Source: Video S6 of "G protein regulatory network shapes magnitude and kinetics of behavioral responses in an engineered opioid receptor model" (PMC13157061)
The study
The authors use C. elegans engineered to express the mammalian mu-opioid receptor throughout the nervous system (tgMOR). They use swimming in liquid as the behavioural readout and test how G proteins and regulators of G protein signaling (RGS proteins) affect responses to the opioid fentanyl.

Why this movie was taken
It is an example of tgMOR animals with and without a CRISPR-made stop mutation in egl-10 (allele bgg221), which encodes an RGS protein related to mammalian RGS6/7, after fentanyl. A companion movie shows both genotypes with vehicle. Two adjacent wells of a 96-well plate lid are filmed in transmitted light, with four young adults per well in 40 µl: left, tgMOR; right, tgMOR; egl-10(bgg221). There are no fluorescent markers; worms appear dark on a pale background. The clip lasts 20 s and was shot 8 min after adding 40 µM fentanyl (the printed label reads "40M"). The scale bar is labelled 200 pixel; its physical length is not given. Which of the two cameras named in the methods was used is not stated.

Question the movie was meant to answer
How do animals of the two genotypes move in liquid after fentanyl, and do they differ?

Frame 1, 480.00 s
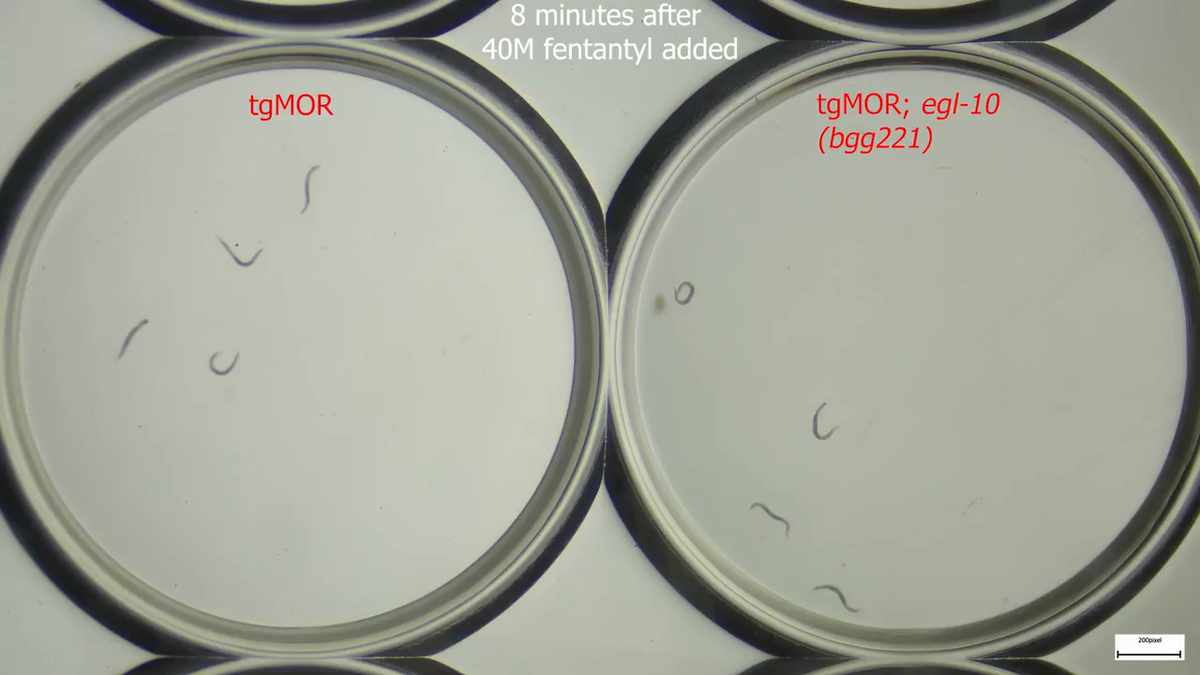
Each well holds four young adult worms whose swimming reports the output of their motor circuit. In *C. elegans* generally, cholinergic motor neurons excite body-wall muscle on one side while GABAergic neurons relax the other, producing alternating C-shaped bends at roughly one to two per second in liquid. Acetylcholine release is promoted by the Gq protein EGL-30 and restrained by the Go protein GOA-1. The transgenic mu-opioid receptor, expressed throughout the nervous system, probably feeds into GOA-1, so fentanyl should quiet transmission and slow or stop swimming. EGL-10 normally restrains GOA-1 signalling (PMC2996360), probably by speeding GTP hydrolysis; the stop mutation should leave GOA-1 active longer and deepen the drug's effect. Loss of EGL-10 can make worms sluggish without drug (PMC2996360), but in the companion vehicle movie all four mutants swim at some point, with cycles near 0.6 s like the tgMOR animals, so mutation alone does not abolish swimming here.

Eight minutes into fentanyl, both genotypes hold bent bodies, so neither group is uniformly straight or limp-looking. The tgMOR animals show a C, a V, a shallow arc and a gentle S; the egl-10 mutants show a nearly closed ring, a C and two sinuous shapes. These could be phases of a swim stroke or postures held by inactive animals. One frame cannot distinguish them; whether the bends alternate will.

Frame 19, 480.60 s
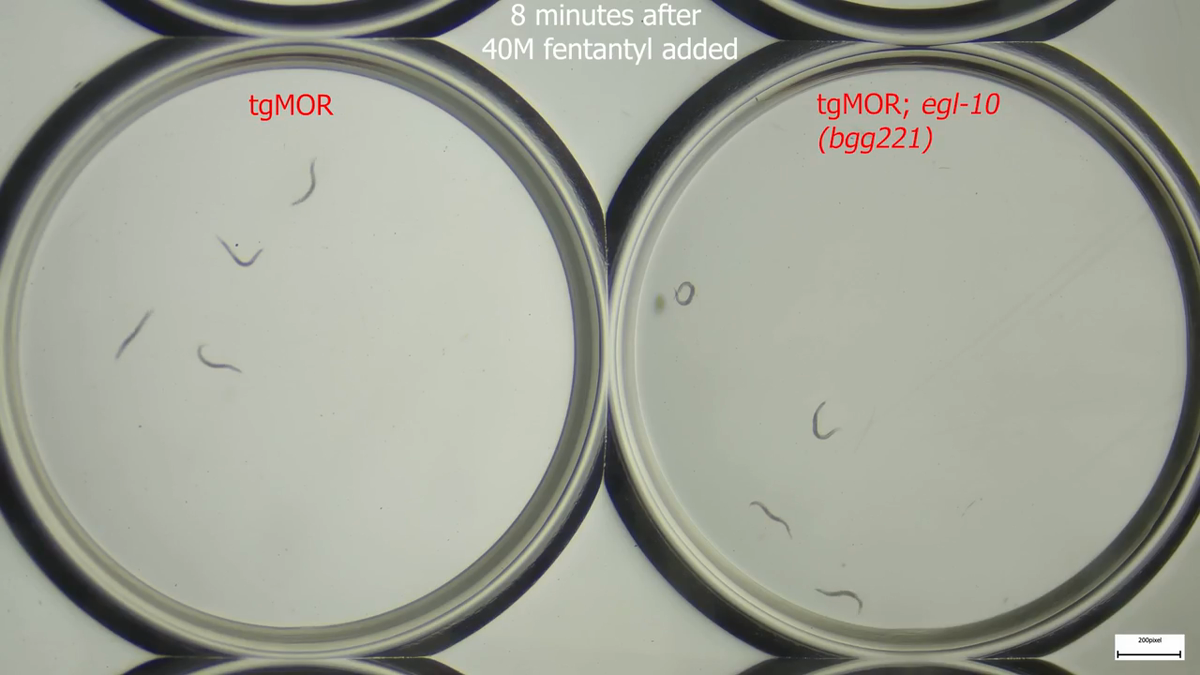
The motor circuit still drives rhythmic swimming in two of the four tgMOR animals, so fentanyl has not silenced this genotype uniformly at 8 minutes. The uppermost animal passes from a C through an S to the opposite C in about 0.35 s. The one that began as a tight C opens while its bend travels toward one end and a new bend forms behind it. Such alternation needs dorsal and ventral muscle to contract in turn, at roughly the usual swimming rate. The V-shaped animal holds its posture. The shallow arc only straightens, which could mean low motor output or the straight phase of a slower stroke.

Among the egl-10 mutants, the ring stays fixed, a held posture. The C keeps its overall shape but its lower end slowly unbends, so it is not completely inert. The animal nearest the lower rim reshapes its bends actively, while its neighbour shifts slightly. Prolonged GOA-1 signalling could explain the near-stillness, but both genotypes contain active and quiet worms, and 0.6 s could fall within a pause.

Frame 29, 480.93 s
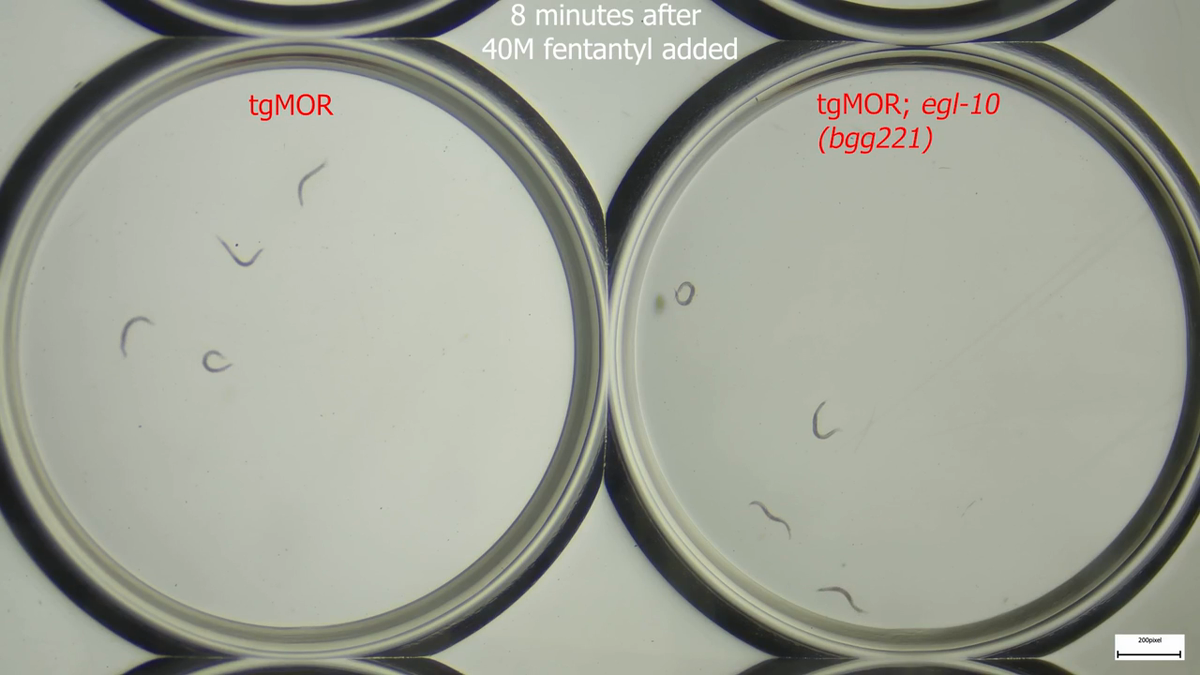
Three of the four tgMOR animals are now swimming, so their motor circuits still generate and propagate bends under fentanyl. The uppermost reverses its curvature through an S within about 0.2 s, then straightens again from one end. The lower animal's hook grows into a nearly closed C. The former shallow arc goes from almost straight to a deep C, the bend starting at one end and spreading along the body, so its straight phase was probably part of a stroke. Only the V-shaped animal stays still.

Among the egl-10 mutants, the ring remains fixed, the C's lower end keeps slowly unbending, and the neighbouring sinuous animal barely changes. Only the animal nearest the lower rim bends clearly, sharpening one curve and then opening it. This three-to-one split fits prolonged GOA-1 signalling suppressing motor output, but with four worms per well and under a second observed, ordinary pauses could contribute.

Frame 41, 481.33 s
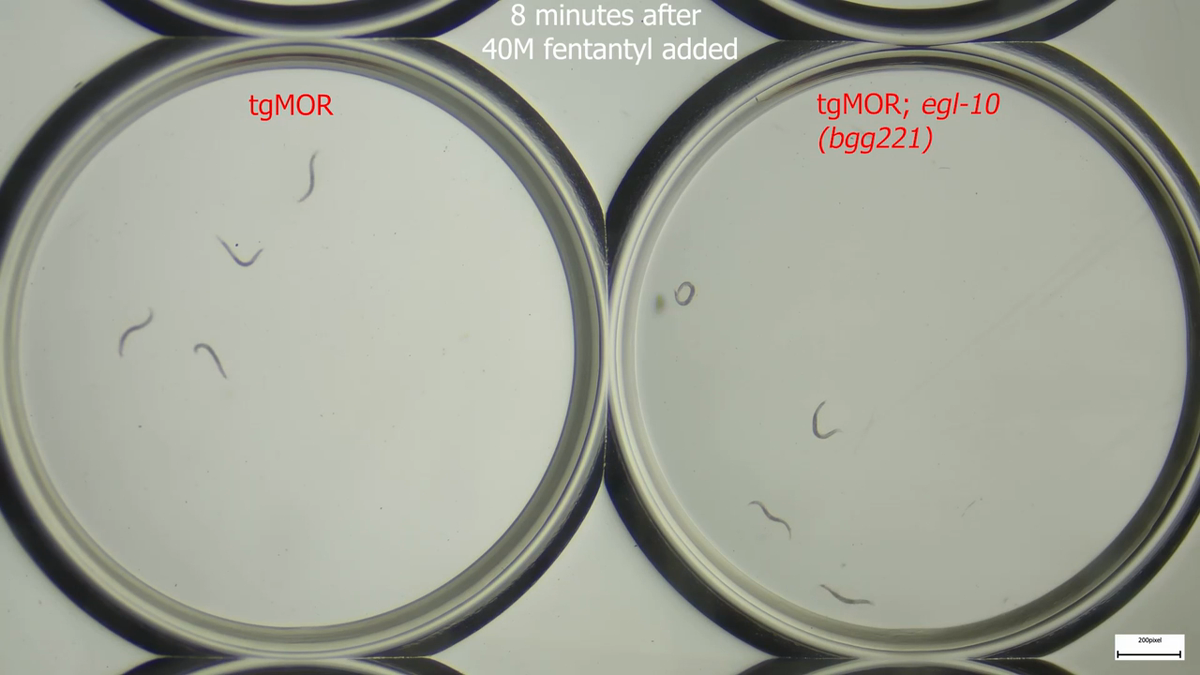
The three swimming tgMOR animals complete further bend reversals, so fentanyl has left both their rhythm and head-tail coordination working. In the uppermost, a new bend starts at its upper end, passes through an S into the opposite C and moves down the body as the upper end begins to curl back, all within 0.4 s. The lower animal uncoils from its tight C within about 0.15 s, then bends the opposite way from one end. The leftmost holds its C for about 0.2 s before one end reverses it into an S. In other work, motor neurons that sense bending in neighbouring body regions help propagate such waves. The leading end is probably the head, because the body behind it is paler than near the other end, as expected ahead of the dark gut. The V-shaped animal remains still.

Among the egl-10 mutants, the rim animal passes through an S to a shallow opposite curve, so this genotype can still alternate muscle contraction. The ring and the sinuous animal stay essentially fixed and the C only unbends slowly at one end, favouring reduced drive to swim over an outright inability to bend.

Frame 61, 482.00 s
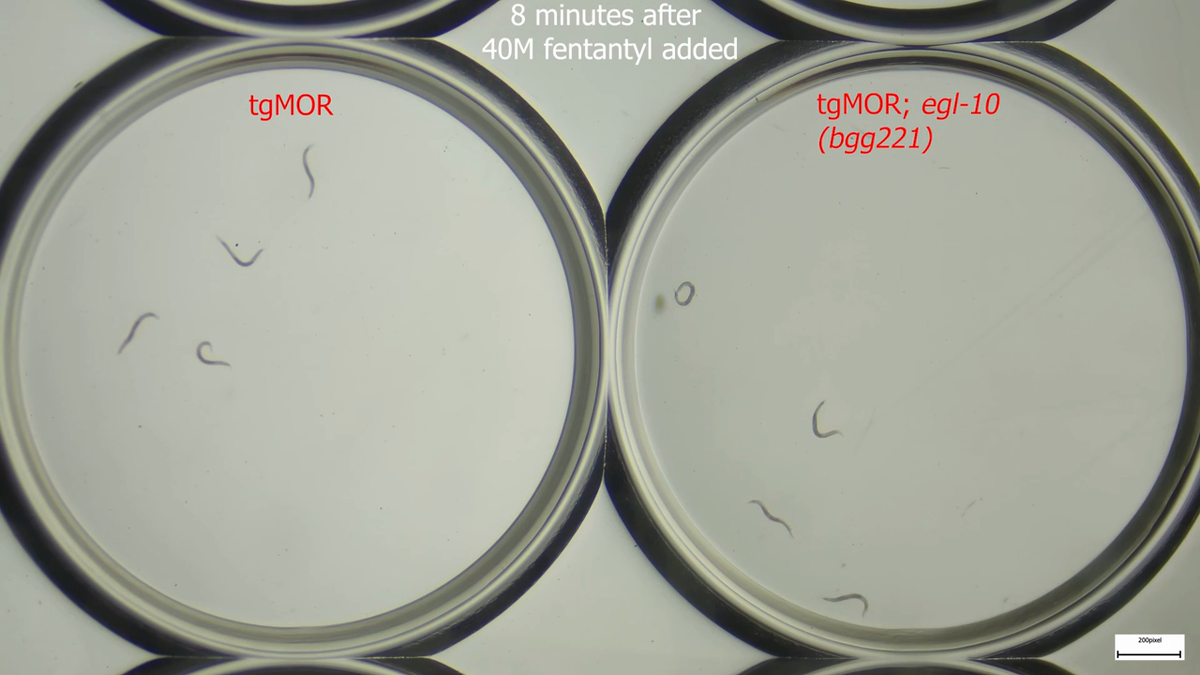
The three active tgMOR swimmers keep their rhythm, with new bends repeatedly starting at the same end of each body, which supports that end being the head. In the uppermost animal, one C gives way through an S to the opposite C in about 0.33 s, so a full cycle takes about 0.67 s, within the usual swimming rate. The lower animal's hook travels toward the other end while the leading end reverses, forming the opposite hook. The leftmost also reverses its leading end, but its rear stays fairly straight, so bending is weaker there in this stroke.

Among the egl-10 mutants, the rim animal goes from a shallow U to an opposite hook in about 0.4 s, comparable to the tgMOR pace. The C's lower end has nearly lost its original upward curl over 2 s, far too slowly for a swim stroke, while its other two companions and the tgMOR V stay essentially fixed. The genotypes therefore differ more in how many animals swim than in stroke speed of those that do, perhaps because prolonged GOA-1 signalling affects whether the circuit enters swimming; four worms per well cannot establish this.

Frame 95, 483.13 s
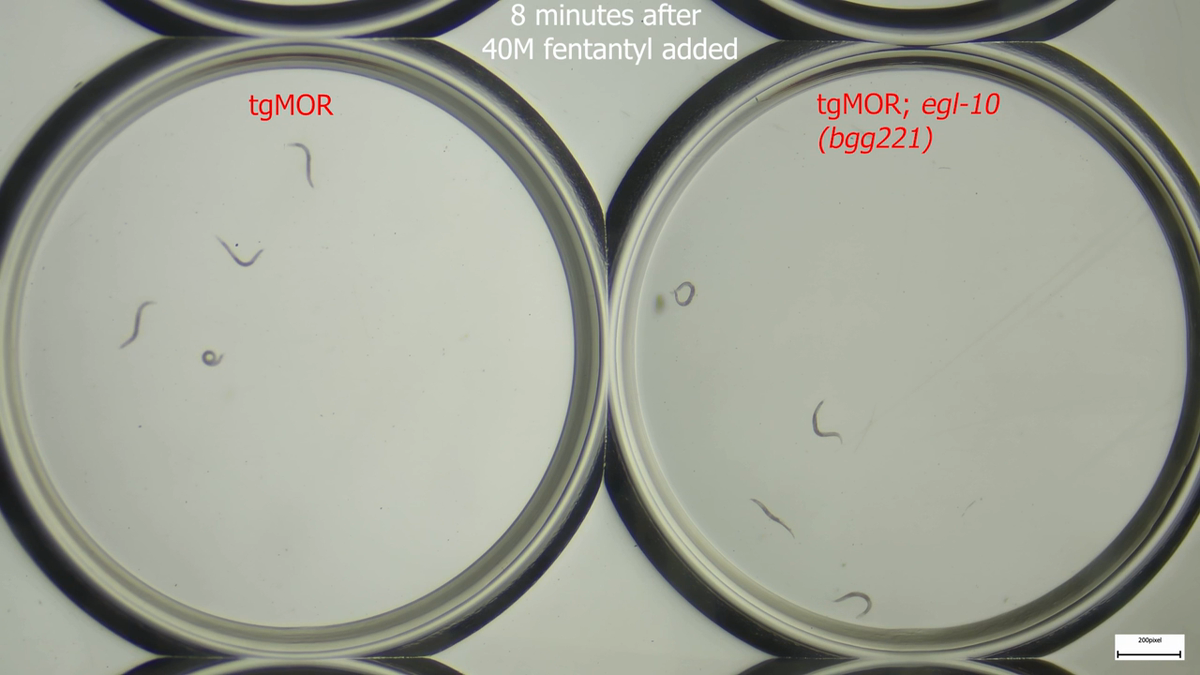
The lower tgMOR animal interrupts its rhythm: its hook tightens into a closed coil by about 482.6 s and stays coiled for the remaining half second. Its muscle can still contract strongly, but the switch to the opposite side is delayed, perhaps because of fentanyl or because this is a deep turn of the kind worms also make spontaneously. The uppermost animal continues alternating bends and returns to the same phase after about 0.7 s. The leftmost deepens its bend into a hairpin and then reverses from the leading end, cycling more slowly, in about 1.1 s; the V stays still.

Among the egl-10 mutants, the rim animal passes through the opposite curve and returns to its hook in about 1 s, showing a complete cycle. Its sinuous neighbour flattens and then bends slightly again, so it retains weak motor output without a swim stroke. The C does not simply hold: its lower end, probably the head, has crossed from its first curl to the opposite bend within about 3 s. Its circuit can thus shift contraction between sides, only very slowly. The ring is still held. Activity varies within animals as well as between genotypes, making longer observation necessary.

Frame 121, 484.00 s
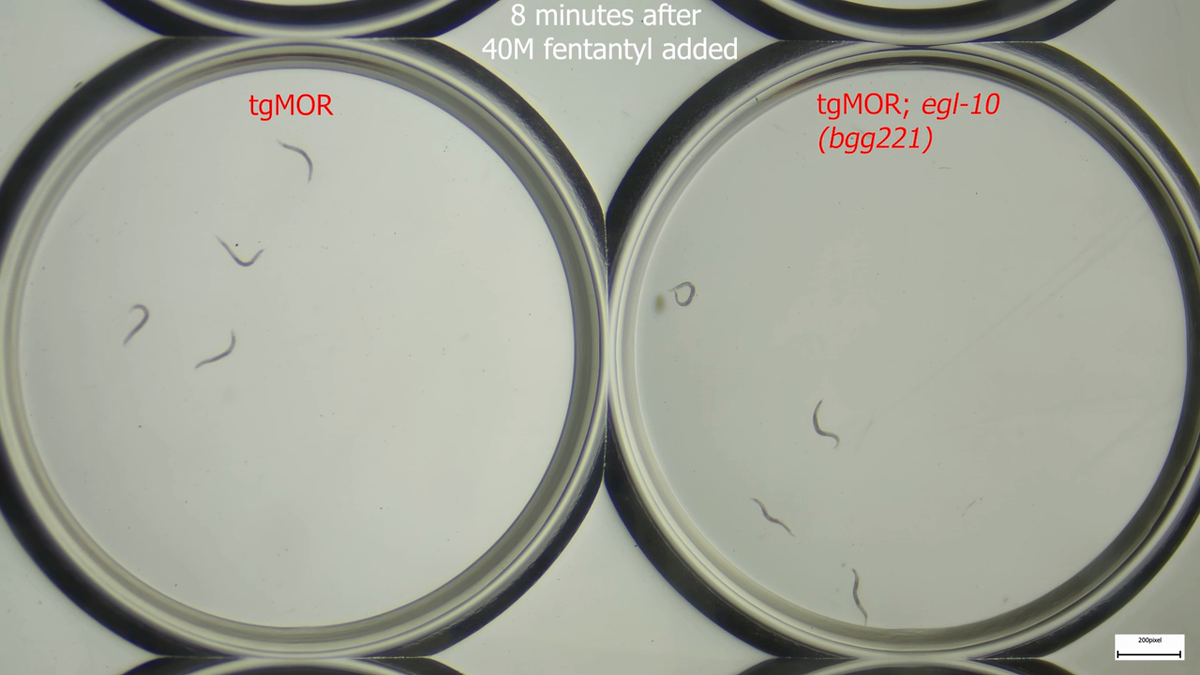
The lower tgMOR animal leaves its coil and resumes swimming, so the interruption lasted under a second rather than becoming paralysis. It loosens from about 483.4 s, unrolls, and new bends start again at one end. That leading end now points roughly 110° away from its heading before the coil, so the coil worked as a deep turn; in other work such coils are a normal way for worms to reorient on plates (PMC5030097), and fentanyl need not be the cause. The uppermost animal returns to the same phase after about 0.7 s, and the leftmost reverses its leading end into a hook. The V remains still.

Among the egl-10 mutants, the rim animal closes into a deep C, lingers there, then swings round and opens into a gentle S with its leading end toward the well wall. The ring begins to open: from about 483.1 s one tip, probably the head, peels outward. The C deepens the new opposite bend at its lower end. Both animals therefore bend actively but take seconds over what a swimmer does in a fraction of one, which favours slowed motor drive over lost contractility.

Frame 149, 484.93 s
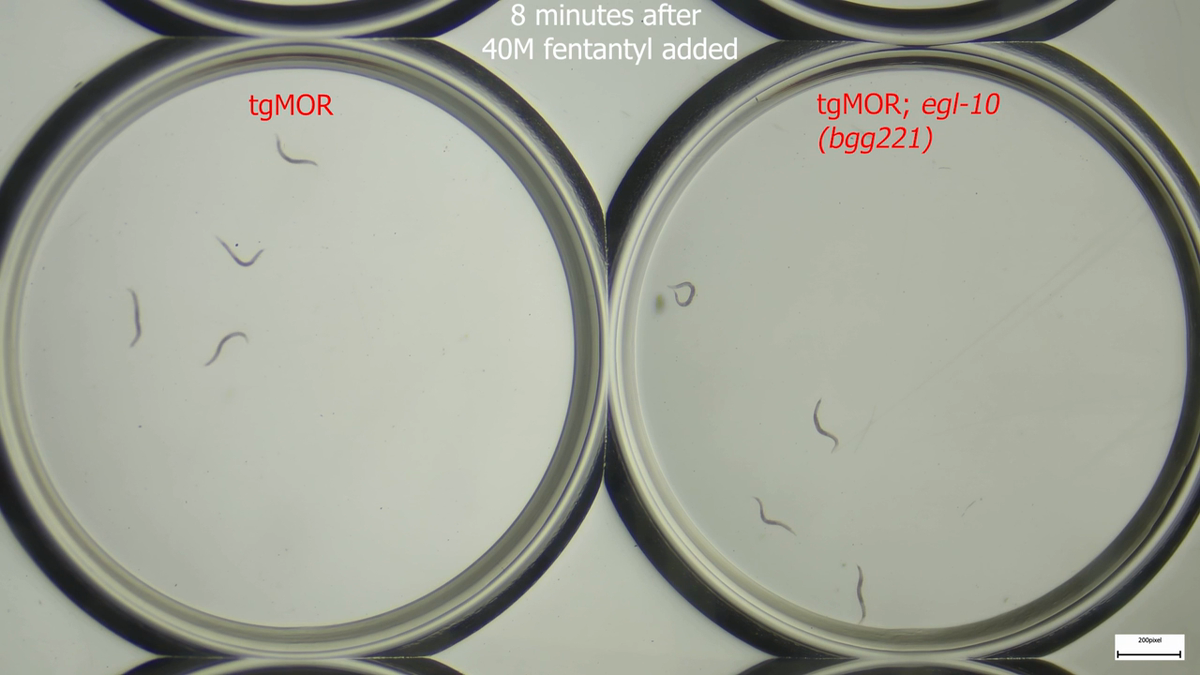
The tgMOR animal that had coiled has recovered its full rhythm. It throws a hook at the leading end, passes it rearward, then makes the opposite hook and begins again, cycling in about 0.73 s. The uppermost also cycles in about 0.73 s, so fentanyl has not blocked sustained alternation in these two. The leftmost is slower. It keeps the same side bent for roughly 0.6 s as the curve moves from the leading end through mid-body, then counter-bends weakly and is almost straight by 484.9 s. Prolonged excitation of one side or delayed drive to the other could explain this. The V remains still.

Among the egl-10 mutants, the rim animal makes a single C by about 484.4 s and relaxes into a shallow S without a deep opposite bend. Its leading end now points at the well wall, so the wall may limit its strokes as well as any weakness of motor drive. Its neighbour bends its upper part into an L, the C passes its new bend a little further from the head end while the rest straightens, and the ring's freed tip extends further outward. These slow changes point to low motor output rather than rigidity.

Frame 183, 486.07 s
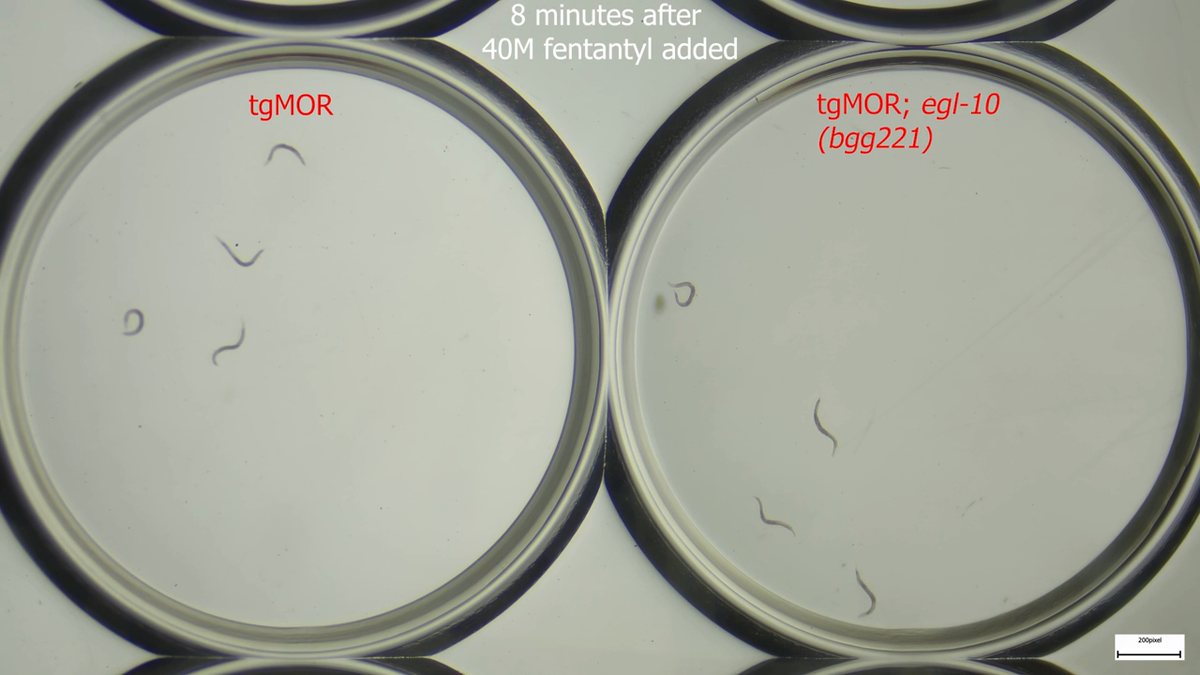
The lower tgMOR animal changes direction. Until about 485.7 s its bends start at the head and run rearward; it then hesitates in an S for about 0.2 s, and the next bend starts at the tail end, which hooks by 486.07 s. The circuit has probably switched from its forward to its backward programme, which uses a different set of motor neurons in *C. elegans* generally. The leftmost animal stalls instead: from nearly straight it bends into a C within 0.2 s, curls almost closed by 485.5 s and stays coiled. One side's muscle is probably kept contracted while drive to the other is delayed; fentanyl could promote this, but a deep turn remains possible. The uppermost keeps cycling in about 0.7 s. The V remains still.

Among the egl-10 mutants, the rim animal, still facing the wall, bends, nearly straightens, then forms a moderate C by 486.07 s, without the deep opposing hooks seen earlier. The C animal becomes an S as its first bend fades and the second moves back from the head. The ring keeps its tip extended and the L-shaped animal holds. Prolonged inactivity remains commoner in the mutants, consistent with stronger GOA-1 signalling.

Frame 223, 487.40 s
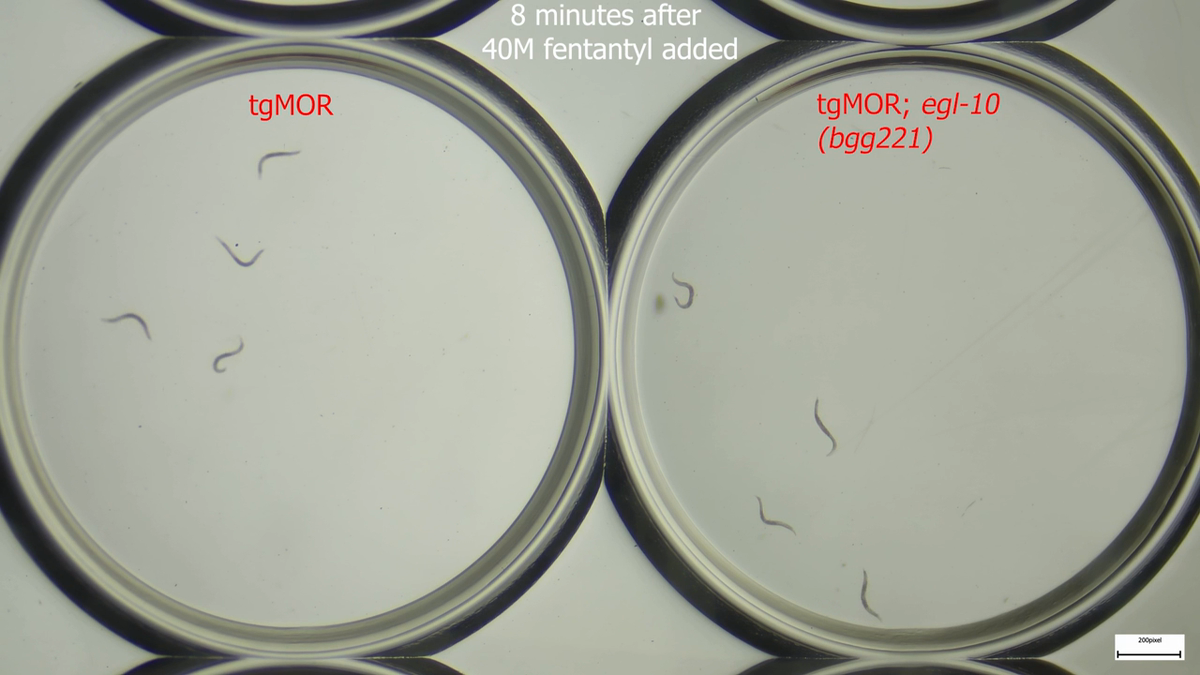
The lower tgMOR animal is now swimming backward: each bend begins at the tail and travels toward the head. These tail-led bends are deeper and slower than its forward strokes, taking more than 1 s per cycle against about 0.7 s before. Its longer cycle therefore accompanies a reversal and need not mean that fentanyl is destabilising its rhythm. The leftmost animal escapes its coil, so its stall of nearly 1 s was transient. After 486.3 s its head end straightens with only a shallow counter-bend, the body is nearly straight by 486.73 s, and the head then hooks to the same side again and passes the bend rearward. Drive to the opposite side thus looks weak. The uppermost keeps cycling in about 0.7 s and the V remains still.

Among the egl-10 mutants, the ring animal opens clearly after 487.0 s as its already extended head end bends outward to the opposite side, ending the ring posture. The C goes on straightening through mid-body. The rim animal repeats a C after about 0.8 s with only weak opposite bends, and the L-shaped animal barely moves. Motor output is present in all but slow or shallow, again consistent with low drive.

